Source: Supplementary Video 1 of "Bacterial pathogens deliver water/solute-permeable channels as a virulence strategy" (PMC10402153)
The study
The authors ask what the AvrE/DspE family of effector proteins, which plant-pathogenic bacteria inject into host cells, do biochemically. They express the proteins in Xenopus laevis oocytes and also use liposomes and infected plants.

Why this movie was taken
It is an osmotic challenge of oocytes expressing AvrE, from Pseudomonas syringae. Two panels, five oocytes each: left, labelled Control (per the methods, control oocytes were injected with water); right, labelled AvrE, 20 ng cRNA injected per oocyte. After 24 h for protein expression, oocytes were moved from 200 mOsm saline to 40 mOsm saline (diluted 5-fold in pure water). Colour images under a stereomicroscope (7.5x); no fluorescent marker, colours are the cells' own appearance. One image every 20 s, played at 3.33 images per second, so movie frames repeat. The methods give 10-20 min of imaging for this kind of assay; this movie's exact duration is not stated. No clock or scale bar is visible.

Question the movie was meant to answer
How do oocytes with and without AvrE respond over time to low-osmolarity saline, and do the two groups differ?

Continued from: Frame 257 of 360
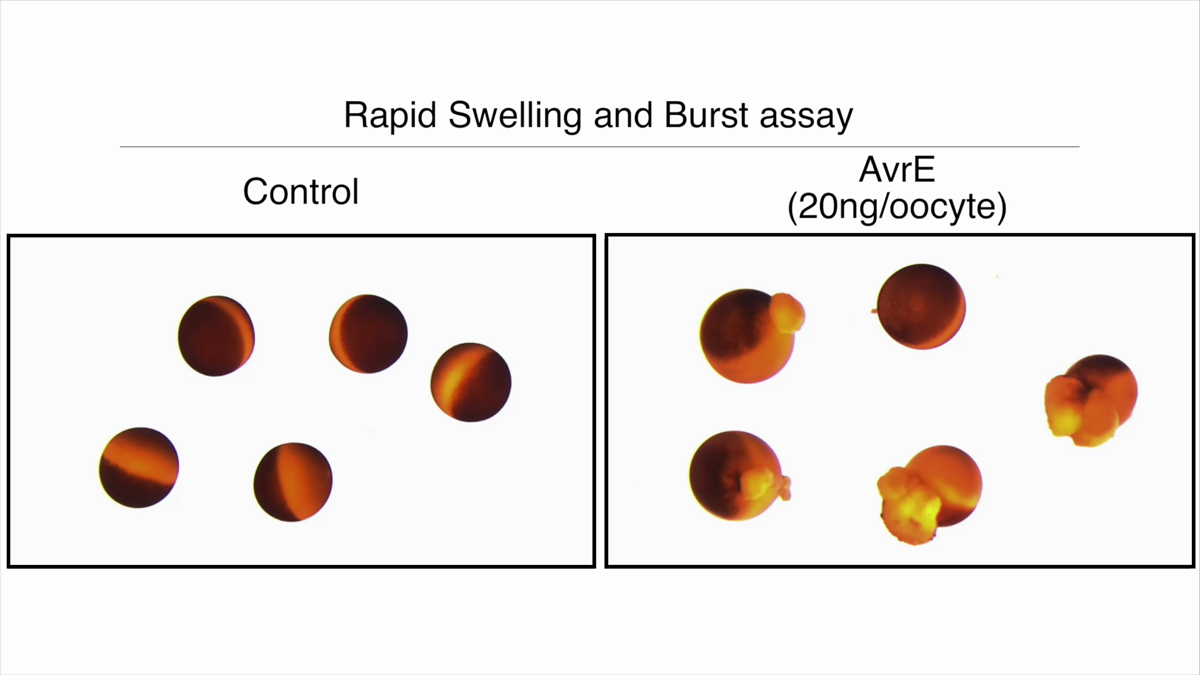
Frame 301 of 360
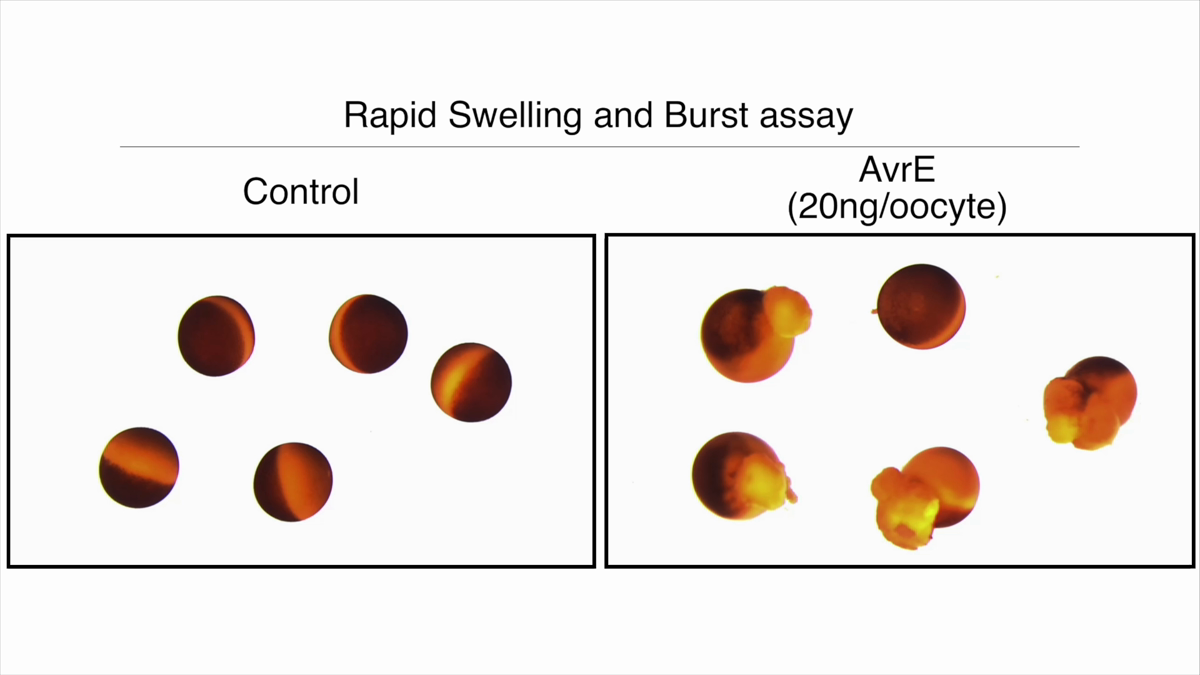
The lower-left AvrE oocyte is becoming the third to rupture widely. Yolky cytoplasm from its newer breach spreads fastest early in the interval, then advances more slowly to the vegetal edge and meets the older extrusion there. The two openings may have joined, though overlapping spills would look the same. Dark, finger-like strips now border the mass on the animal side, probably pigmented cortex split or dragged as the hole widened. The cell body narrows by about 2%, most of it within the first 20 s step, consistent with lost contents and tension.

The upper-left oocyte's lobe also grows mainly early, then slows and roughens. Its body narrows by a little under 1% and then holds its size. Its opening is probably narrower, letting water entry roughly balance the outflow. The two earlier burst cells only ooze, with their spills still cohesive.

The uppermost AvrE oocyte keeps its outline while its body shrinks by about 0.2%. It swelled early but is now slowly losing volume, so a small leak at the nub, or one out of view, probably spares it from bursting better than a stronger surface alone would explain. Controls remain intact and widen by about 0.3%.

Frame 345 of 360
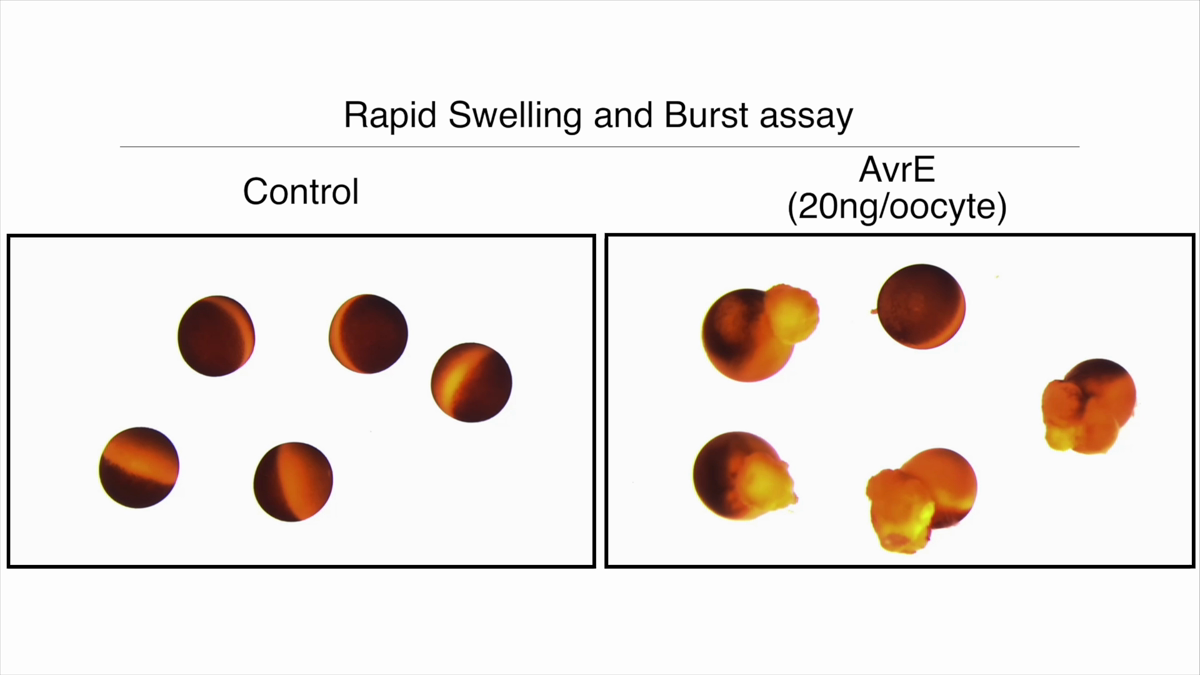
The ruptured AvrE oocytes are now emptying slowly, and no further cell breaks. The upper-left cell's lobe spreads and roughens, with a distinct step outward in the last image, while its body keeps nearly the same size, so water entry probably still pushes yolky cytoplasm through the opening. Pigment in the middle of its animal cap thins into a widening pale patch, probably cortex stretched or drawn away. In the lower-left cell, yolk broadens, blurs the dark cortical strips and largely engulfs the old extrusion, yet the body re-expands by nearly 1%, so water still enters even a torn cell. The two earliest burst cells ooze on, and the lower-centre one frays at its remaining pigmented edge, where pale wisps appear, perhaps a new small leak.

The uppermost AvrE oocyte remains round, with its nub slightly longer and its body shrinking very slowly. Four of five AvrE cells have therefore spilled contents, while all five controls stay intact, widen by only about 0.3% and keep clean pigment borders. This supports AvrE making oocytes vulnerable to osmotic stress, probably by speeding water entry. A water-conducting pore, accumulated solutes or a weakened cortex could each contribute, and water-injected controls cannot separate these or exclude a general effect of expressing foreign protein.

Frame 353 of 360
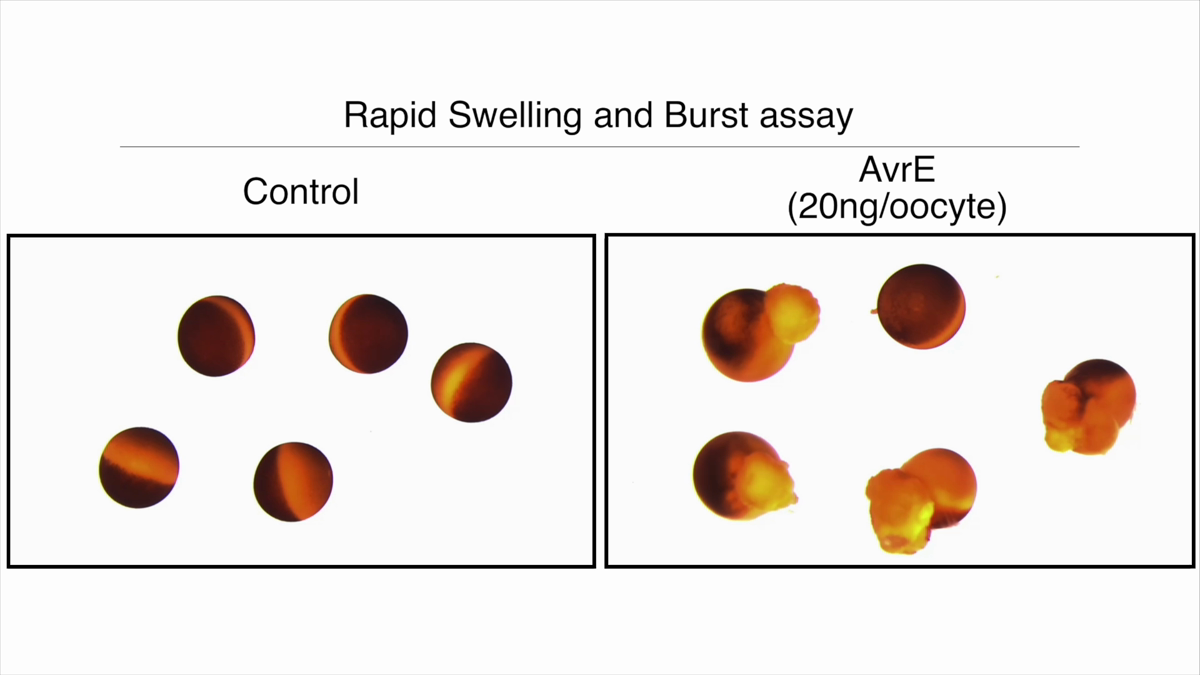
The system barely changes over this interval, which covers only one time-lapse image (20 s). The four ruptured AvrE oocytes keep nearly the same spills and body sizes, with at most a slight further spread of yolk in the lower-left cell. Their outflow is now slow enough to be hard to detect over this time, unlike the sudden tears earlier. That fits openings that have already relieved most of the pressure, leaving thick yolk that holds together in the dilute saline.

The uppermost AvrE oocyte still holds its round outline and small nub, with no measurable swelling. Slow leakage probably offsets its water entry, since it swelled at the start and has since shrunk a little, though envelope stiffness could also contribute; the outline alone cannot tell how much. All five controls remain intact and the same size over this step, so the difference between the groups persists to nearly the end of the movie.

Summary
Dilute saline draws water into *Xenopus* oocytes. Membrane permeability sets the swelling rate, while membrane, cortex and vitelline envelope determine when cells fail. The picture renews every 8 frames, giving 45 images and, at 20 s each, about 14 min 40 s.

AvrE oocytes started about 9% wider (some 30% in volume if spherical), several with locally ragged pigment borders. In the first 2 min they widened by about 2%, seven times more than controls. By frame 137 (5 min 40 s) they had widened 2–6% (roughly 7–18% in volume), against about 1% in controls. Pale breaks appeared by frame 49 (2 min) and grew. The lower-centre cell burst by frame 145 (6 min) and the rightmost by 161 (6 min 40 s). The upper-left and lower-left cells kept swelling, to about 8% and 7% wider, then extruded contents by 257 (10 min 40 s); the latter's breach widened greatly by 301 (about 12 min). Outflow then slowed, leaving cohesive yolk. The uppermost cell kept only a small, slowly lengthening nub, stopped swelling at about 2% and then shrank slightly. Controls stayed intact and swelled steadily but slowly, by 2–3% in width over the whole movie.

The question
The movie clearly shows that the groups differ, but explains why only partly. In the same diluted saline, four of five AvrE oocytes spilled their contents, and the fifth developed only a nub; none of five controls broke. Frames 1, 49 and 137 show the faster AvrE swelling, frames 145 and 161 the first open bursts, frame 257 later failures, and frame 353 the persistent contrast. Faster swelling supports greater water entry with AvrE. It does not show whether AvrE itself conducts water, loads the cell with solute, or weakens the cortex. Water-injected controls leave open a general effect of foreign protein, and only five cells represent each group. For comparison, aquaporin-expressing bullfrog oocytes also swelled and began to break within 5 min in dilute saline while water-injected ones did not (PMC5936062), so fast water entry can be enough to break oocytes.

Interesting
1. AvrE cells were larger from the start, and the first two burst after only about 14% more volume. They may have gained solute and water during expression, using up their membrane reserve. In the study's companion movie, DspE oocytes also start about 9% wider than controls. Fairly sure of the size difference, unsure of its cause. Measure the same cells before injection and through expression, then assay ion content and cortical stiffness.

2. Most breaks began at or near the pigment border, several where it was already ragged or pitted. The authors say of DspE oocytes that bursting is mainly at the cRNA injection site, where the extracellular layer is weaker, so the same is likely here; AvrE might also disturb cortical actin. Fairly sure of the location, unsure of the cause. Vary and mark the injection site, and image actin and tagged AvrE.

3. Leak size seems to decide each cell's fate. The uppermost cell's swelling slowed as its nub appeared and it never burst, while the lower-left cell swelled on behind a small extrusion until it tore again. A steady small leak may act as a relief valve, though less AvrE or a stiffer envelope could also spare a cell. Sure of the timing, unsure of the cause. Quantify AvrE per cell, view cells from several sides, and repeat with envelopes removed.

